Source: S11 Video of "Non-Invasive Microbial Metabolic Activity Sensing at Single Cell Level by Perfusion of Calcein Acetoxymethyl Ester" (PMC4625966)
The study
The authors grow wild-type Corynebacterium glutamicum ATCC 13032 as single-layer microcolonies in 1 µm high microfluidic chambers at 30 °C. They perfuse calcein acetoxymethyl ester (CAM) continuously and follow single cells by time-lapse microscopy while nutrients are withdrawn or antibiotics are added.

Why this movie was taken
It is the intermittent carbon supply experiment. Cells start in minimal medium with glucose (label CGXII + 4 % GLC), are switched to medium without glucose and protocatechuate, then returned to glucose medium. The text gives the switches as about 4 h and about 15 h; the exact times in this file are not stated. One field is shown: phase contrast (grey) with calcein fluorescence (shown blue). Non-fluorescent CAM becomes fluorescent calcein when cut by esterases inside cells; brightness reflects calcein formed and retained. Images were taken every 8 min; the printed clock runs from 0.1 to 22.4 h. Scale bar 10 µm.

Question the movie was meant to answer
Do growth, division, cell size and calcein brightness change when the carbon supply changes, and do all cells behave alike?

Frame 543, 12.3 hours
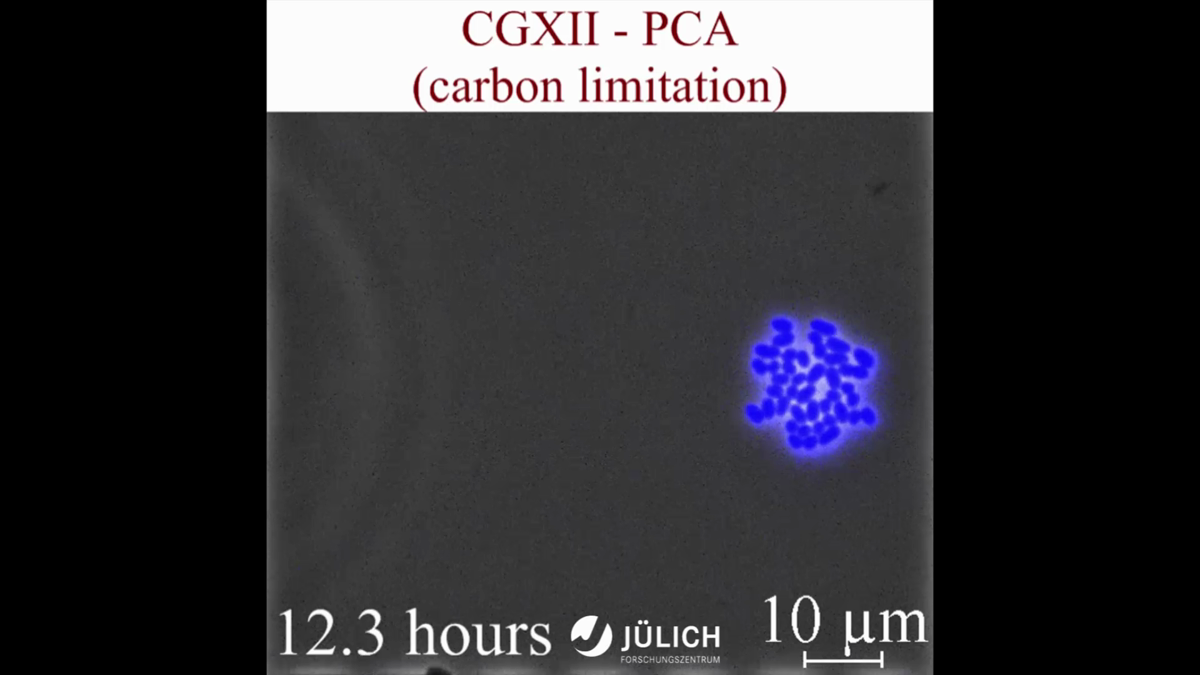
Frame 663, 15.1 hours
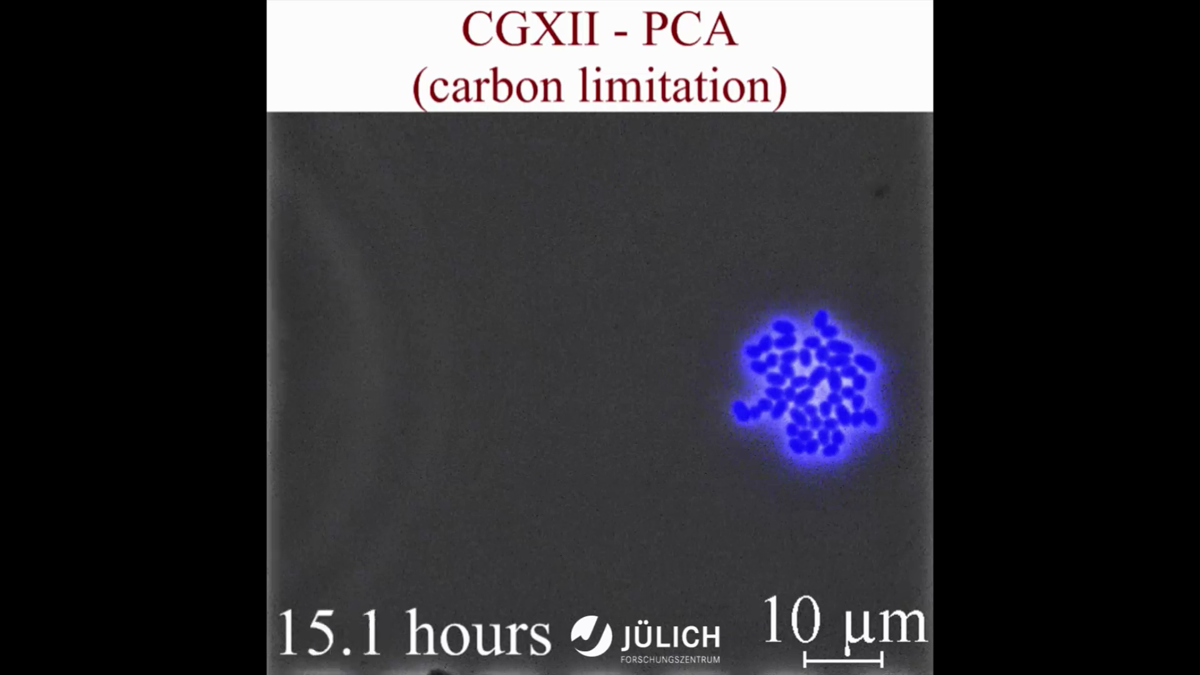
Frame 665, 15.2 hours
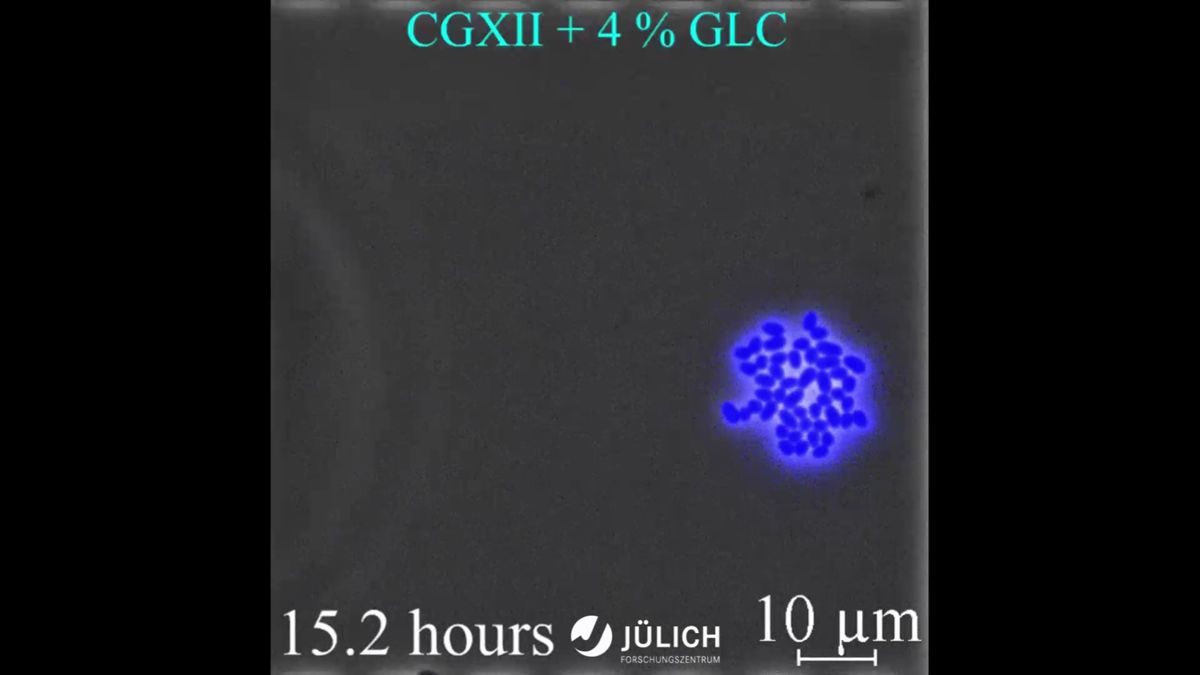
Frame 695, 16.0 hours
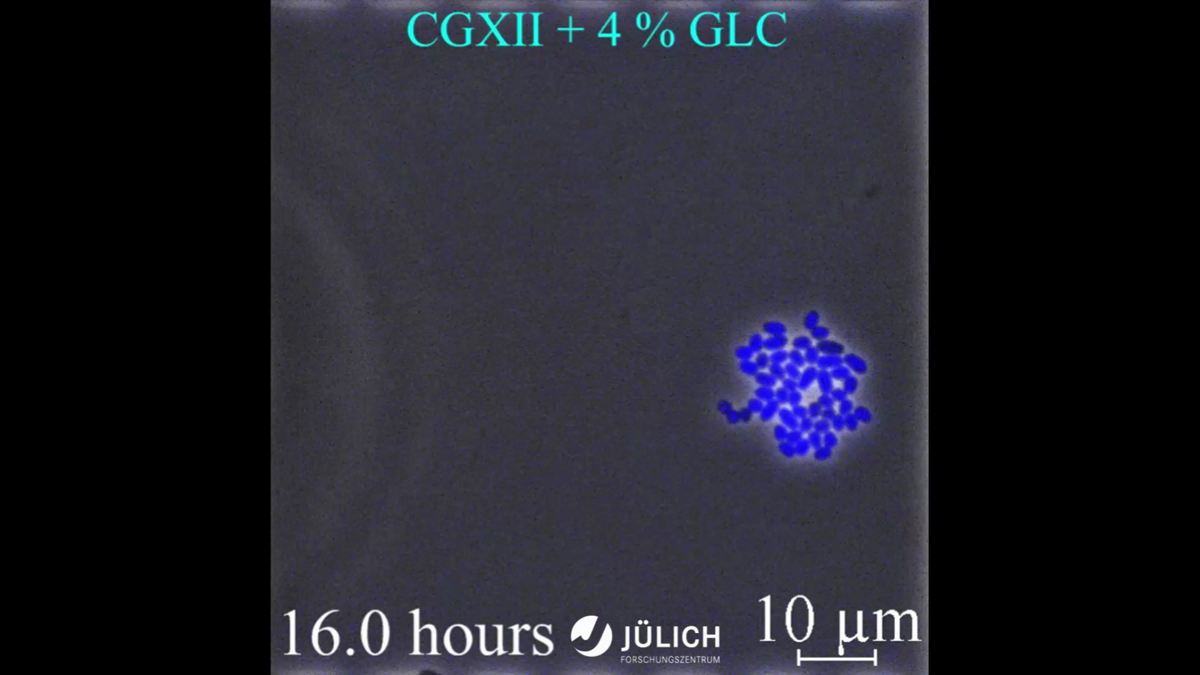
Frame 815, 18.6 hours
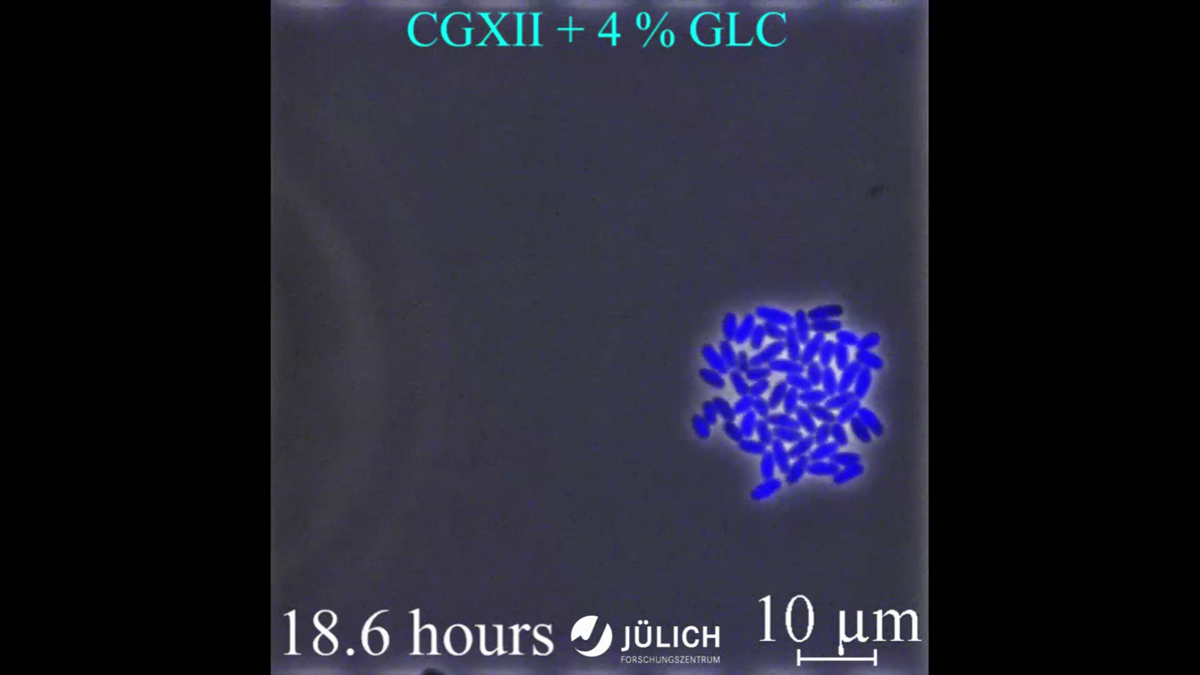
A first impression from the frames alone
Brief calcein dip in only some cells after glucose returns. Frames: by 16.0 h a minority of cells have dropped well below saturation while touching neighbours stay bright. The upper-right rod and lower-right cells are bright again by about 16.4 to 16.6 h, but the left arm stays dim. Cell area rises by less than a tenth, so dilution is too slow. Inference: a burst of energy-driven export, a transient quench, or a difference in reserve or transporter state. The dim cells form patches, which could mean shared lineage or shared local exposure. Rapid drop and recovery in a subset is not explained by the background.

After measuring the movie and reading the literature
Most starved bacteria lose dye when sugar returns
When glucose returns, at least 41 of 49 outlined cells in this starved colony lose stored calcein and partly regain it, though the movie's clipped blue display makes it look like a minority; the paper already plots this dip and small rebound cell by cell.

What cannot be tested comes first: the file holds no unclipped cell values, no inhibitor treatment and no pedigree. The pump mechanism, equal loss per cell and lineage effects therefore remain inference.

Starved Corynebacterium glutamicum goes on making calcein from CAM while export is inhibited, and cells become very bright. After glucose returned, the first reader saw a minority dim and recover. Those cells are real: the upper-right rod, left arm, top pair and lower-right cells darken by 16.0 h and most brighten again.

The claim that only a few respond does not hold. Of 49 outlined segments, 41 fall and rise again by at least 5 grey levels, 36 by at least 10 and 23 by at least 20. Ten never drop below 235, so their fall is hidden or absent. Unclipped glow outside the colony falls about 77-87 % in 8 of 8 directions. This glow averages many cells and cannot prove that each one fell.

The other carbon movie repeats the event: its glow falls from 87.9 to 28.6 and partly returns, although only 6 of its 31 segments fall visibly below 235. In both iron movies, where glucose medium replaces glucose medium, the glow roughly doubles instead. The fall therefore follows carbon return rather than switching as such. The rebound may partly be a switch-related CAM pulse, but the iron rise comes earlier than the carbon rebound, so its cause is open.

The source paper already shows this. It reports an immediate fall and attributes it to active efflux. Fig 5B plots unclipped single cells falling to a trough and rebounding, and Fig 7D shows a small peak in the colony mean. It also reports slow-losing dormant cells, which argues against a strictly uniform response. Outside this paper, glucose-powered release of ethidium from E. coli is established.

Several measurements go against complete uniformity. Only 18 of 38 clearly falling segments regained 90 % of their visible loss by frame 723. Rod and arm, equally dim at 16.0 h, recover differently, and dimness persists to frame 747. Yet apparent patches weaken once edge position, size and neighbour haze are modelled, with p between 0.026 and 0.083. A few unusual cells in one colony are not enough to claim a new cell state.

I judge the sighting partly right, energy-driven export plausible and already proposed by the authors, and the minority claim a display effect.

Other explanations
1. Only a small subset responds (about 0.05). For: 10 of 49 here and 25 of 31 in S12 stay at or above 235. Against: those are clipped, and unclipped glow falls in all sectors of both colonies; Fig 5B.
2. Clipping of an equal fractional fall as the full account of cell differences (about 0.25). For: most cells were clipped beforehand. Against: in Fig 5B cells converge to a narrow band, and rod and arm, equally dim at 699, recover differently. Equality in this colony cannot be tested without raw data.
3. Haze and edge geometry as main cause of the patches (about 0.5). For: edge, size and haze explain 31-40 % of the variance and clustering falls to p=0.026-0.083. Against: rod and one arm segment remain outliers.
4. Lineage or cell state (about 0.25). For: persistence to frame 747. Untested: no pedigree.
5. Quenching or pH (about 0.05). Against: fluorescence stays well below its starved level in Figs 7D and 9C; not directly excluded.
6. Focus, exposure or codec (about 0.03). Against: iron movies brighten on the same schedule.
7. Dilution by growth (below 0.02). Phase-dark area rises about 8 % (5694 to 6156 px) while glow falls over 75 %.

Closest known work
Nearest: PMC4625966 (source; opened): same strain, dye and switch; reports the fall, plots the rebound per cell. Left as new: only possible patchiness and unequal recovery, both unproven.
PMC2774284 (opened): E. coli loaded with ethidium bromide without glucose, then active efflux followed with and without glucose, by bulk fluorometry and flow cytometry. Same principle of glucose-powered dye release; differs in species, dye, inhibitor loading, and lack of time-lapse of individual cells in a colony.
PMC8406135 (opened): efflux-dependent all-or-none response of E. coli to a protonophore; shows that efflux and energy state can split a population; no starvation or calcein.
PMC5007472 and PMC8790346 (search openings only): dye perfusion in C. glutamicum; model of ATP and efflux-pump expression.

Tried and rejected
Background step as read-out of this colony's export: rejected, it matches the glucose medium in iron movies. Rebound as purely the CAM pulse: timing fits poorly. Pre-switch brightness as predictor of dimness: impossible, cells are clipped. Patches independent of optics: came out weak after haze modelling. Lineage: not run.

